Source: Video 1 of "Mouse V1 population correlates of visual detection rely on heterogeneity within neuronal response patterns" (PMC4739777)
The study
The authors train head-fixed, water-restricted wild-type C57BL/6 mice to lick when a drifting grating appears (0 to 100% contrast). They image neurons in layer 2/3 of primary visual cortex (V1) with two-photon microscopy and compare population activity in detected and undetected trials.

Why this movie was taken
It is a raw data example from animal 5, awake and doing the task. Left: xy-corrected, otherwise unaltered fluorescence, with time and frame number above; by the methods, the dyes are Oregon Green BAPTA-1 (calcium; presumably green) and sulforhodamine-101 (astrocytes; presumably red). Right, top: stimulus screen (grey, or a grating) and licking status. Middle: per-trial mean dF/F0 and heterogeneity (mean difference in z-scored activity between neuron pairs) against contrast; green dots, licking response; red dots, none. Bottom: live traces of both over the last 8 s; grey shading, stimulus; red dotted lines, licks. First 10,000 frames, acquired at 25.4 Hz; no scale bar.

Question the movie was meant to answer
How steady is the recording during the task, and how do mean activity and heterogeneity compare between trials with and without a licking response?

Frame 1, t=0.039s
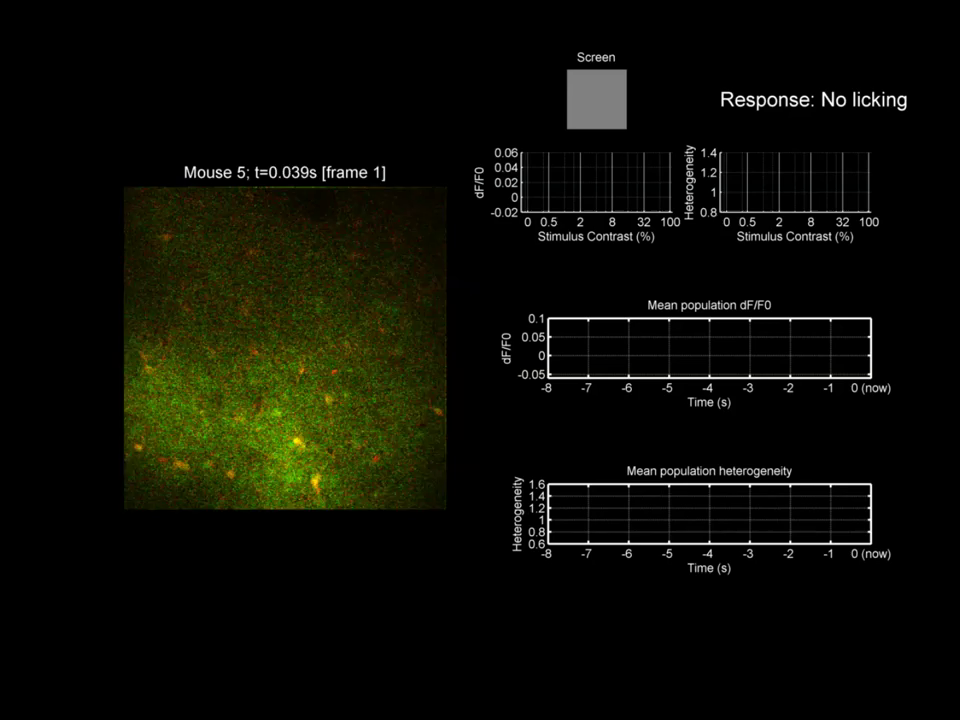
The tissue is layer 2/3 of primary visual cortex in an awake, head-fixed mouse. Here, pyramidal cells and interneurons receive visual drive, largely relayed from thalamus through layer 4, along with local and feedback input carrying arousal and task signals. When a neuron spikes, calcium enters through voltage-gated channels and binds Oregon Green BAPTA-1, raising its fluorescence within tens of milliseconds; the slower decay makes this a smoothed record of firing. Sulforhodamine-101 marks astrocytes, so that glia can be separated from neurons.

A grating should excite neurons tuned to its orientation and direction more than others, increasingly so at higher contrast. The experiment asks whether a thirsty mouse's lick follows the population's overall activity (mean dF/F0) or how differently its neurons are active (heterogeneity).

For now the mouse faces a blank grey screen and is not licking, so the cortex has no grating to encode. Calcium dye fills cell bodies and neuropil as a diffuse haze, stronger on one side of the field, probably from uneven loading. The scattered bright cells carrying both dyes are probably astrocytes, which also take up the calcium dye. One noisy frame cannot show who is firing, and the empty plots give no activity baseline yet.

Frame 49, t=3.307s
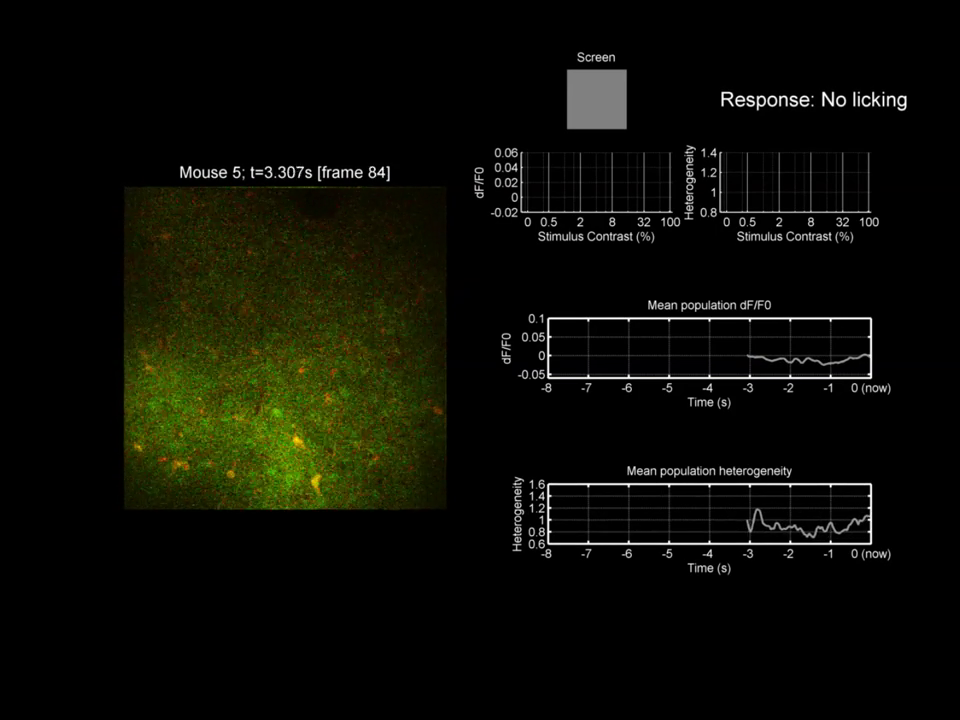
With no grating to drive it, V1 is showing ongoing activity: the screen stays grey and the mouse does not lick, yet population calcium fluctuates. Mean dF/F0 sinks from zero to about -0.02 over roughly two seconds, then returns to zero within about one. A slightly negative value does not mean negative firing, only calcium just below the reference F0. Sparse spontaneous spiking and shifting arousal could produce this slow wander, though neuropil signal or small movements in depth, which xy-correction cannot remove, may contribute.

Heterogeneity varies more. It briefly reaches about 1.2 while the mean stays near zero, falls to roughly 0.7, then climbs to just above 1 as the mean recovers. Neurons can thus differ more or less from one another without much change in average activity, although that first peak might be a start-of-trace effect.

The astrocytes hold their positions, so lateral registration is steady. These seconds give a first pre-stimulus baseline.

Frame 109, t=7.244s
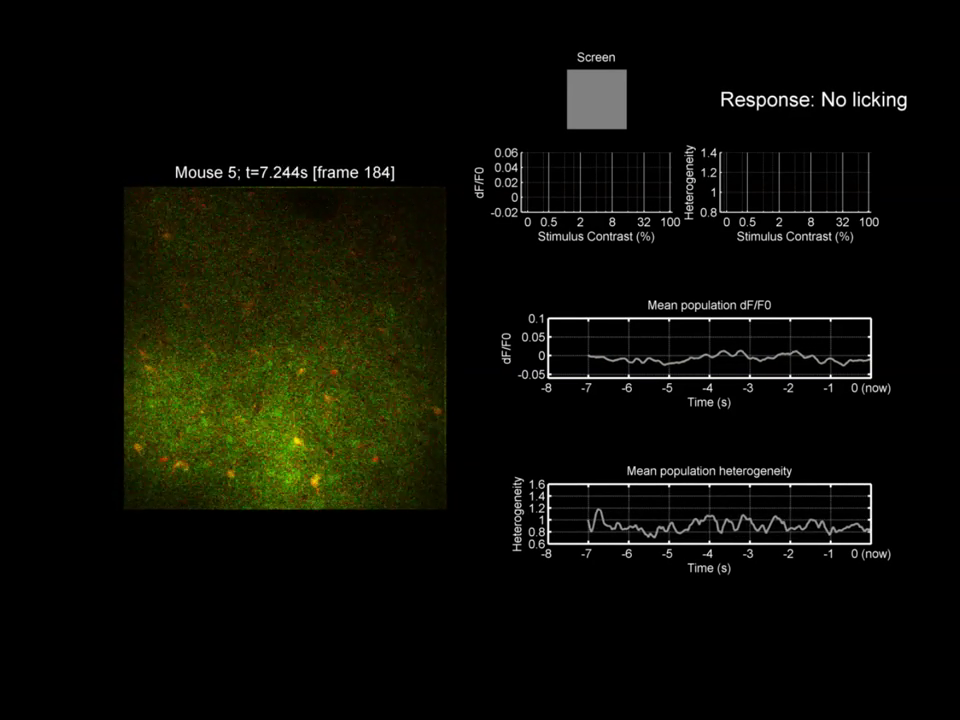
V1 is still idling: no grating appears and the mouse does not lick, so these changes reflect internal activity rather than a visual response. Mean dF/F0 rises slightly above zero (about 0.01) in two low swells, then sinks to about -0.025 and only partly recovers.

Heterogeneity swings faster, between roughly 0.75 and 1.1 in under a second, but tends to run higher during the swells and lower in both dips of the mean. Sparse firing could explain this loose link: calcium transients in a few neurons lift the average a little and set those cells apart, whereas in a lull most neurons sit near the same low level. Some of the fastest swings may be noise or brain movement.

Heterogeneity has not returned to its opening 1.2, which slightly favours a start-of-trace effect. Astrocytes keep their lateral positions, so the same tissue is being sampled, although their changing visibility leaves room for small depth shifts.

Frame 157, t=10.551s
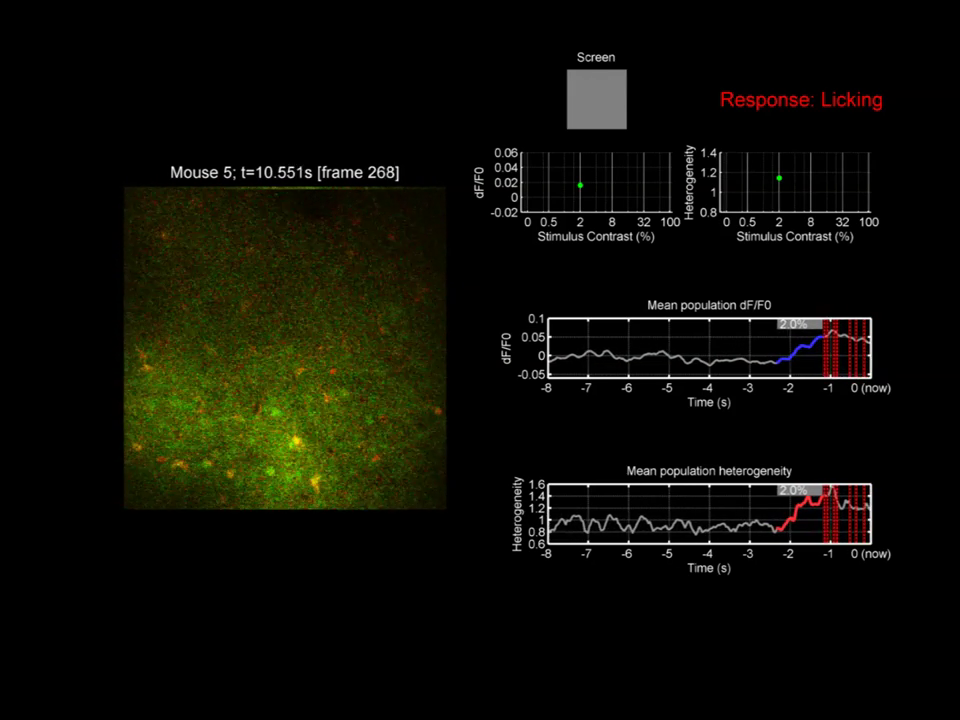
V1 now responds to its first grating, and the mouse reports it. At only 2% contrast, the drifting grating raises population calcium from about -0.02 to 0.05 over roughly 1.1 seconds. Heterogeneity climbs sooner, from about 0.8 to 1.4 in some 0.7 seconds, while the mean is still only partway up. A few round cell bodies brighten among unchanged neighbours, as expected if a subset, probably neurons tuned to this grating, fires strongly and pulls away from the rest.

Both rises precede the first lick, so licking movements cannot have started them, though arousal might contribute. The grating ends as licking begins. Both measures peak just afterwards (near 0.07 and 1.55), then decline to about 0.04 and 1.2 as licks continue. Slow calcium clearance, reward-related input and licking-related brain movement could all shape this tail.

The trial's stimulus-period averages, about 0.017 and 1.15, give the first licking point; there is no missed trial yet for comparison.

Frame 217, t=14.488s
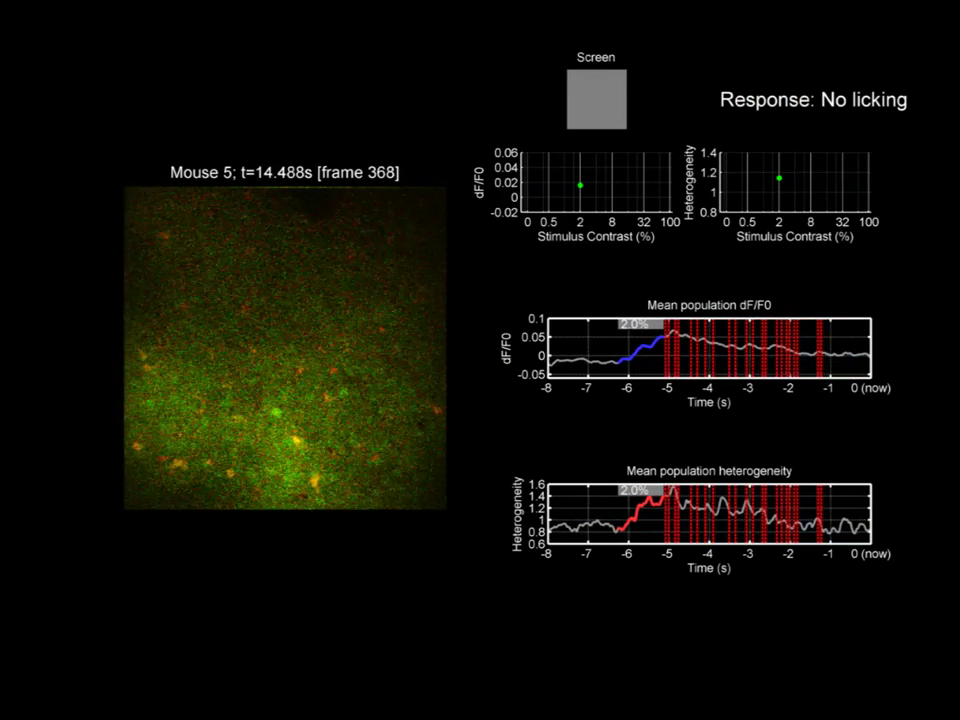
V1 is returning to its idling state, but not as one simple decay. With the grating gone, mean dF/F0 falls to about 0.025 within 1.5 seconds of its peak, holds there for over a second, then drops to near zero. Dye clearance can explain the first fall. The shoulder probably needs continued firing, perhaps tied to reward, arousal or drinking, or a movement effect.

Heterogeneity stays at about 1.1 to 1.4 with large swings, then falls to its old 0.8 to 1.0 range. It leads the mean down, as it led it up, suggesting that neurons become more alike before their summed calcium clears. Both measures fall through a late, dense bout of licking, so licking alone does not sustain them. The mouse then stops.

Single cells do not all follow the population. One round cell that flared during the grating has faded. Another, dim before the grating, is brightest about two seconds after it ends and remains bright while the mean is back at baseline. Fixed dye loading cannot produce that change, so this cell is probably still firing, perhaps with licking or reward rather than with the grating.

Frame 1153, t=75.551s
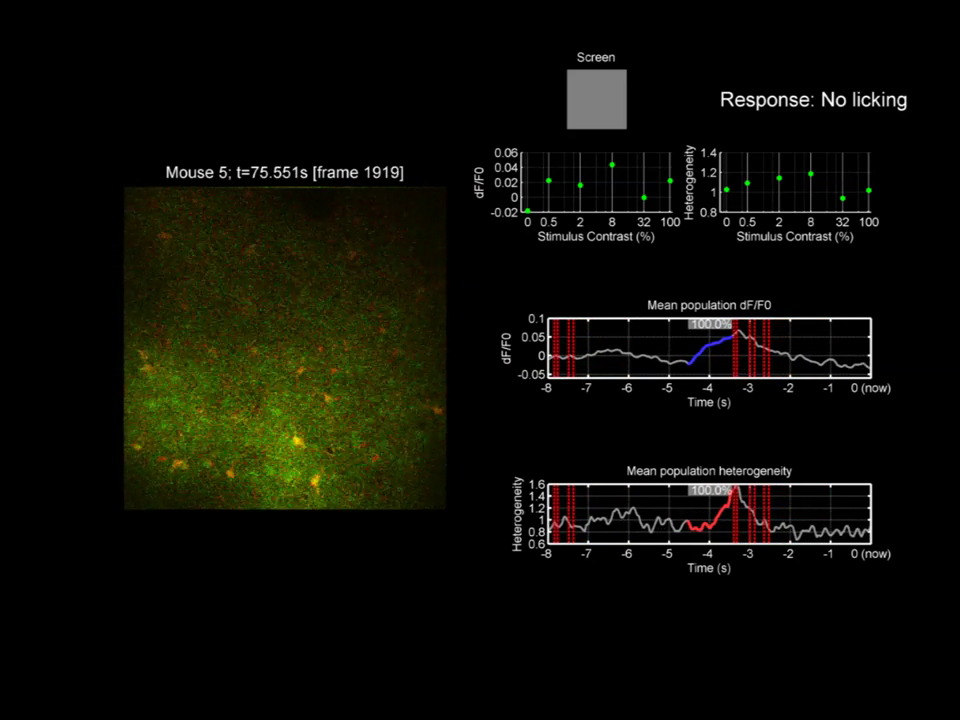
V1 has now been sampled once at each of six contrasts, and the mouse licked every time, but not every lick can be detection. At 0%, the lick comes within about 0.1 seconds of trial onset. The mouse also licks on grey roughly every seven seconds, so this response is probably chance. The tissue is jolted sideways at about that lick, then returns.

The averages do not simply grow with contrast: 8% gives the highest (about 0.043 and 1.18), while 32% gives about 0 and 0.94. Yet at 32% the mouse licks after only 0.3 seconds, which cuts the average off while calcium is still climbing; both measures go on to above 0.06 and 1.5. The 0.5% point (0.022 and 1.09) is partly inherited, because a surge on grey to 0.06 and 1.4, about a second earlier, is still fading.

At 100%, mean dF/F0 climbs at once from about -0.02, while heterogeneity stays near 0.9 for half a second before surging to 1.55. Perhaps many neurons are driven together before a subset pulls away. Heterogeneity therefore does not always lead, as the 2% trial suggested.

Most licks between gratings raise neither measure, but a bout near 39 to 40 seconds comes with a rise to 0.05 and 1.4, so licking, or what prompts it, may contribute. The bright neuron-like cell has dimmed, as activity would.

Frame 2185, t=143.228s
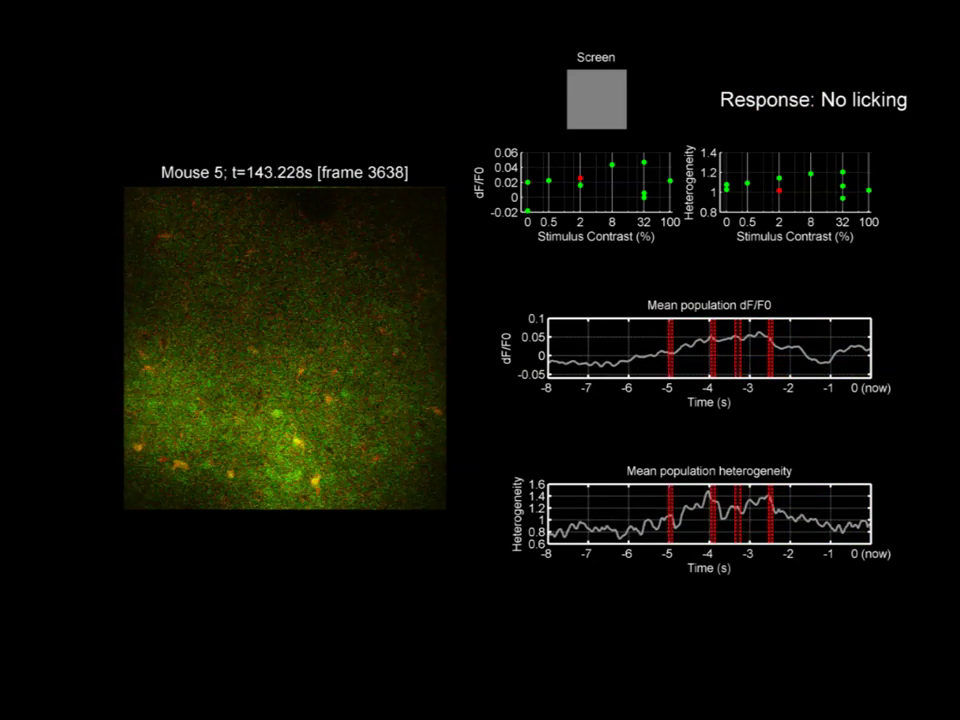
V1 now supplies its first missed trial, at 2% contrast. Compared with the earlier hit, mean dF/F0 is higher (about 0.026 versus 0.017) but heterogeneity is lower (1.02 versus 1.15). Similar total activity may therefore be spread more evenly across neurons when the mouse fails to respond, but one pair is weak evidence. Three 32% hits span about 0 to 0.047 in mean and 0.94 to 1.2 in heterogeneity, largely because the mouse licked after 0.3, 0.5 and 1.4 seconds and so ended the averages at different points of the climb. The 0.5-second trial still peaks near 0.08 and above 1.5. A second 0% lick again follows trial onset within about 0.1 seconds.

Just now, without a marked grating, the mean climbs from about -0.02 to 0.06, starting a second before the first lick; most of the heterogeneity surge, to 1.5, follows that lick. Arousal or reward expectation could recruit neurons here, with licking-related input or movement adding to it. In other mice, some frontal axons in V1 are active with licking (PMC9247711).

One round, neuron-like cell brightens during both the latest 32% response and this surge but dims between them, so its firing is not tied to a grating. A second flares in both 32% trials here, whose bars run the same way as in the first 2% trial, but not in the oblique 2% miss, as orientation tuning predicts.

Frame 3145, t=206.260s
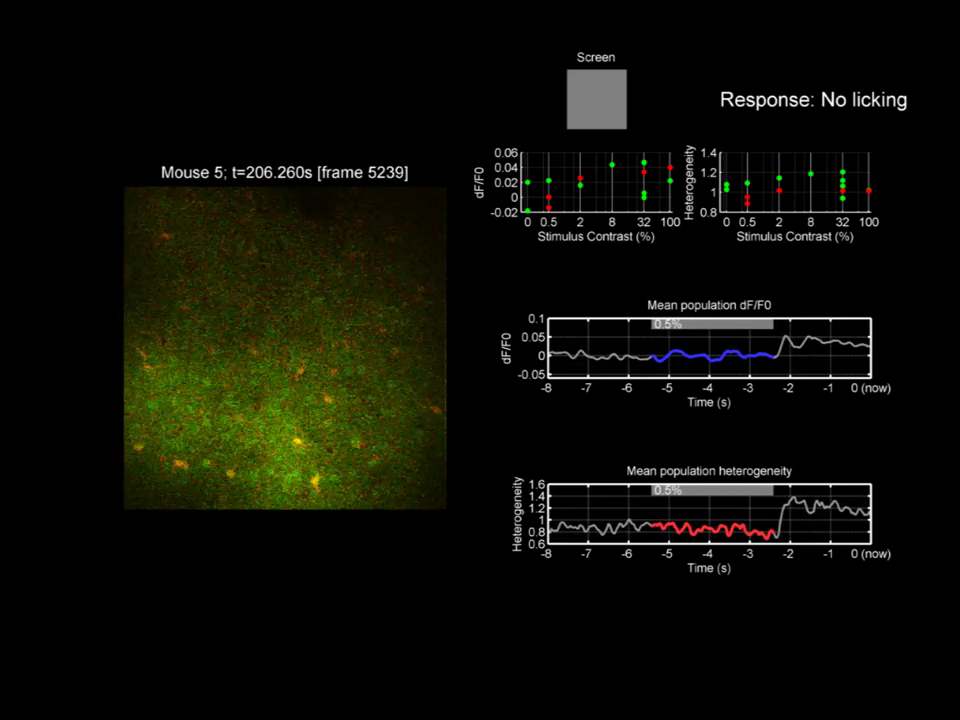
V1 now has five missed trials, and neither mean activity nor heterogeneity fully separates them from hits. At 0.5% contrast, both misses fall below the hit in mean dF/F0 (about 0 and -0.013 versus 0.022) and heterogeneity (0.95 and 0.88 versus 1.09). At 100%, however, the miss has the higher mean (0.04 versus 0.022) and nearly equal heterogeneity.

The 100% and 32% misses are not failures of visual drive. In each, the mean rises to about 0.06 within a second of onset, heterogeneity climbs to about 1.5 at or just after the grating's end, and the mouse licks about 0.3 or 0.7 seconds after it ends. These look like responses that came too late. The plotted miss values match only about the first second of each grating, so the late climb is not counted.

During the latest 0.5% miss, the mean hovers near zero while heterogeneity sinks to about 0.7, as if the faint grating barely recruits the tuned neurons. Just after it ends, the mean jumps to 0.05 and heterogeneity to 1.4 within half a second, with no lick marked. The earlier 0.5% miss ended without such a jump, so grating offset alone does not explain it; arousal, another body movement or an unshown task event might.

Earlier, after the 32% trial, the mean dips to about -0.05 while heterogeneity stays near 0.8. A shift shared by most cells, from neuropil, blood flow or depth movement, would largely cancel in pairwise differences.

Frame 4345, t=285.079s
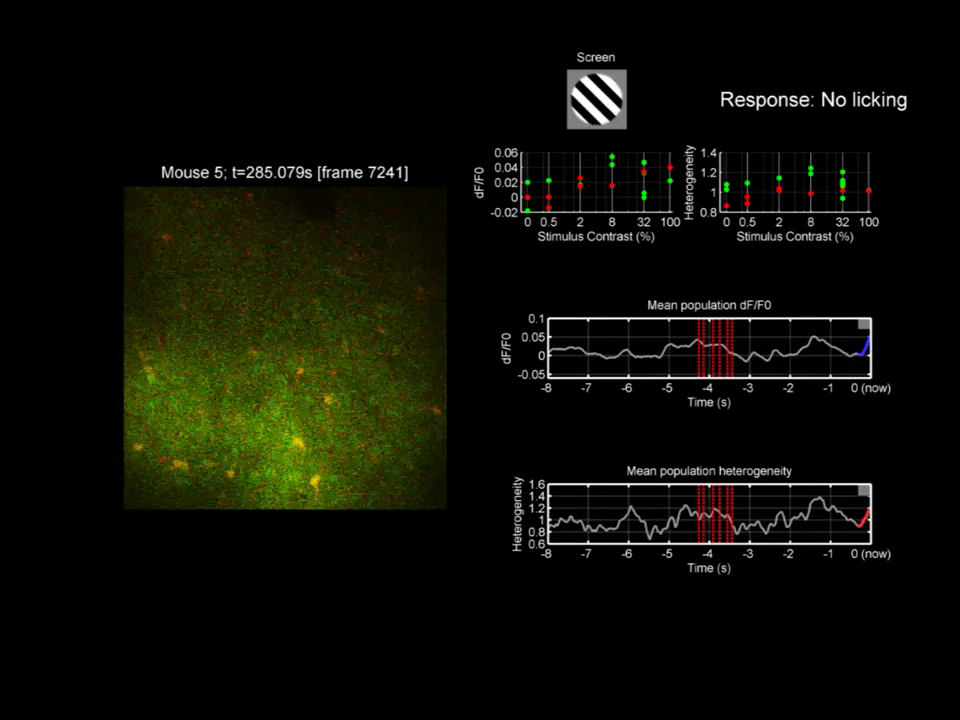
V1 is starting a new 100% response: within about 0.3 seconds of grating onset, mean dF/F0 rises from zero to 0.05 and heterogeneity from 0.9 to 1.2, before any lick. Here they climb together. In the latest 32% hit, however, the mean rose at once while heterogeneity stayed near 0.85 for about 0.8 seconds, then climbed to 1.4 before licking began. Broad early drive followed by stronger firing in a subset could explain that lag, but the order varies between trials.

Eight misses now favour heterogeneity as the better correlate of responding. All lie at or below about 1.04, whereas most hits lie higher; one 0% hit (1.03), one 32% hit (0.94) and the 100% pair still break the separation. At 8%, the miss is plotted lower in both measures (0.016 and 0.98, versus hits near 0.05 and 1.2), but that covers only about the grating's first second. Soon afterwards the population reaches 0.04 and 1.4, and the neuron-like cell that flared in the earlier 32% trials with these bars flares at least as strongly as in the latest 8% hit with the same bars, yet the mouse never licks. Recruiting the tuned cells, at least this late, is not enough for a response.

About two seconds after the last licks on grey, and about a second before this grating, a lick-free surge reached 0.05 and 1.4, again suggesting internal drive or unrecorded movement.

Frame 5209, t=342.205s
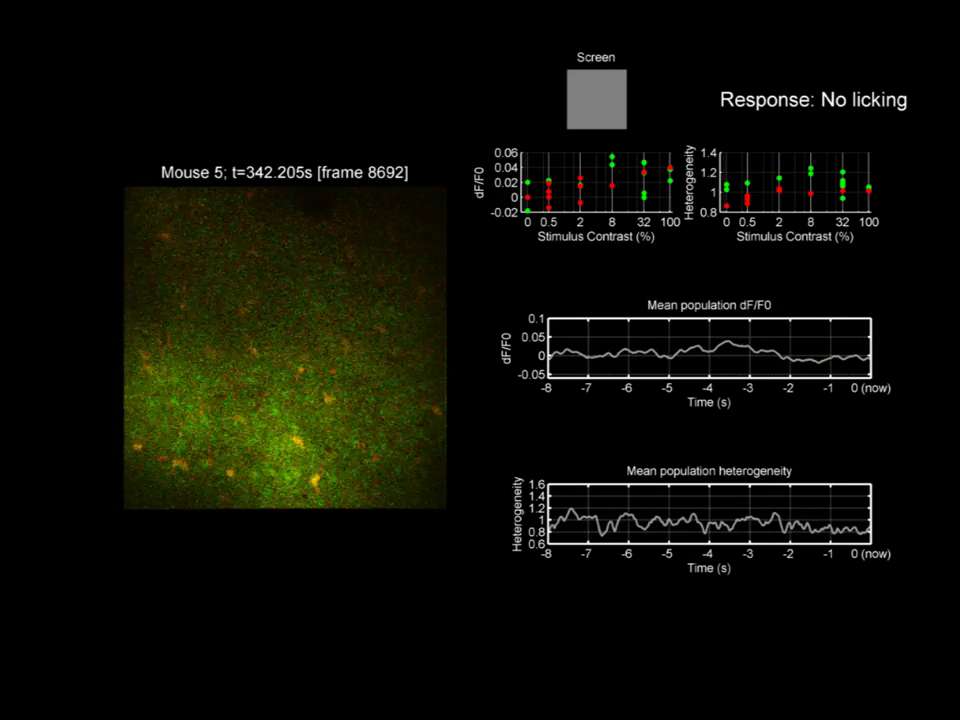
V1 barely registers the latest 0.5% grating, and the mouse lets its full three seconds pass without licking. Mean dF/F0 falls during the stimulus from about 0.025 to -0.025, then recovers near zero. Heterogeneity swings between 0.8 and 1.2, as it does at baseline. The visual drive is probably too weak to rise above ongoing activity. Some of the fall may be decay from a spontaneous swell that peaked near 0.05 before onset.

The plotted mean for this miss (0.018) nearly equals that of the hit (0.022), but only because the plotted value covers the opening second, when the swell is still draining; over all three seconds the mean is near zero. Eleven misses still fit the heterogeneity pattern: all four at 0.5% stay below 0.98, against 1.09 for the hit. That hit also began in the tail of a surge on grey, so the comparison is weaker than it looks. The 100% response ends as a hit after 1.8 seconds, with a mean like the miss (about 0.04) and heterogeneity only slightly higher (1.05 versus 1.02), so strong contrast still separates poorly.

Back on grey, the mean swells to 0.04 without a heterogeneity surge, perhaps from activity or neuropil signal shared across cells. Both measures then settle low, while astrocytes keep their lateral positions.

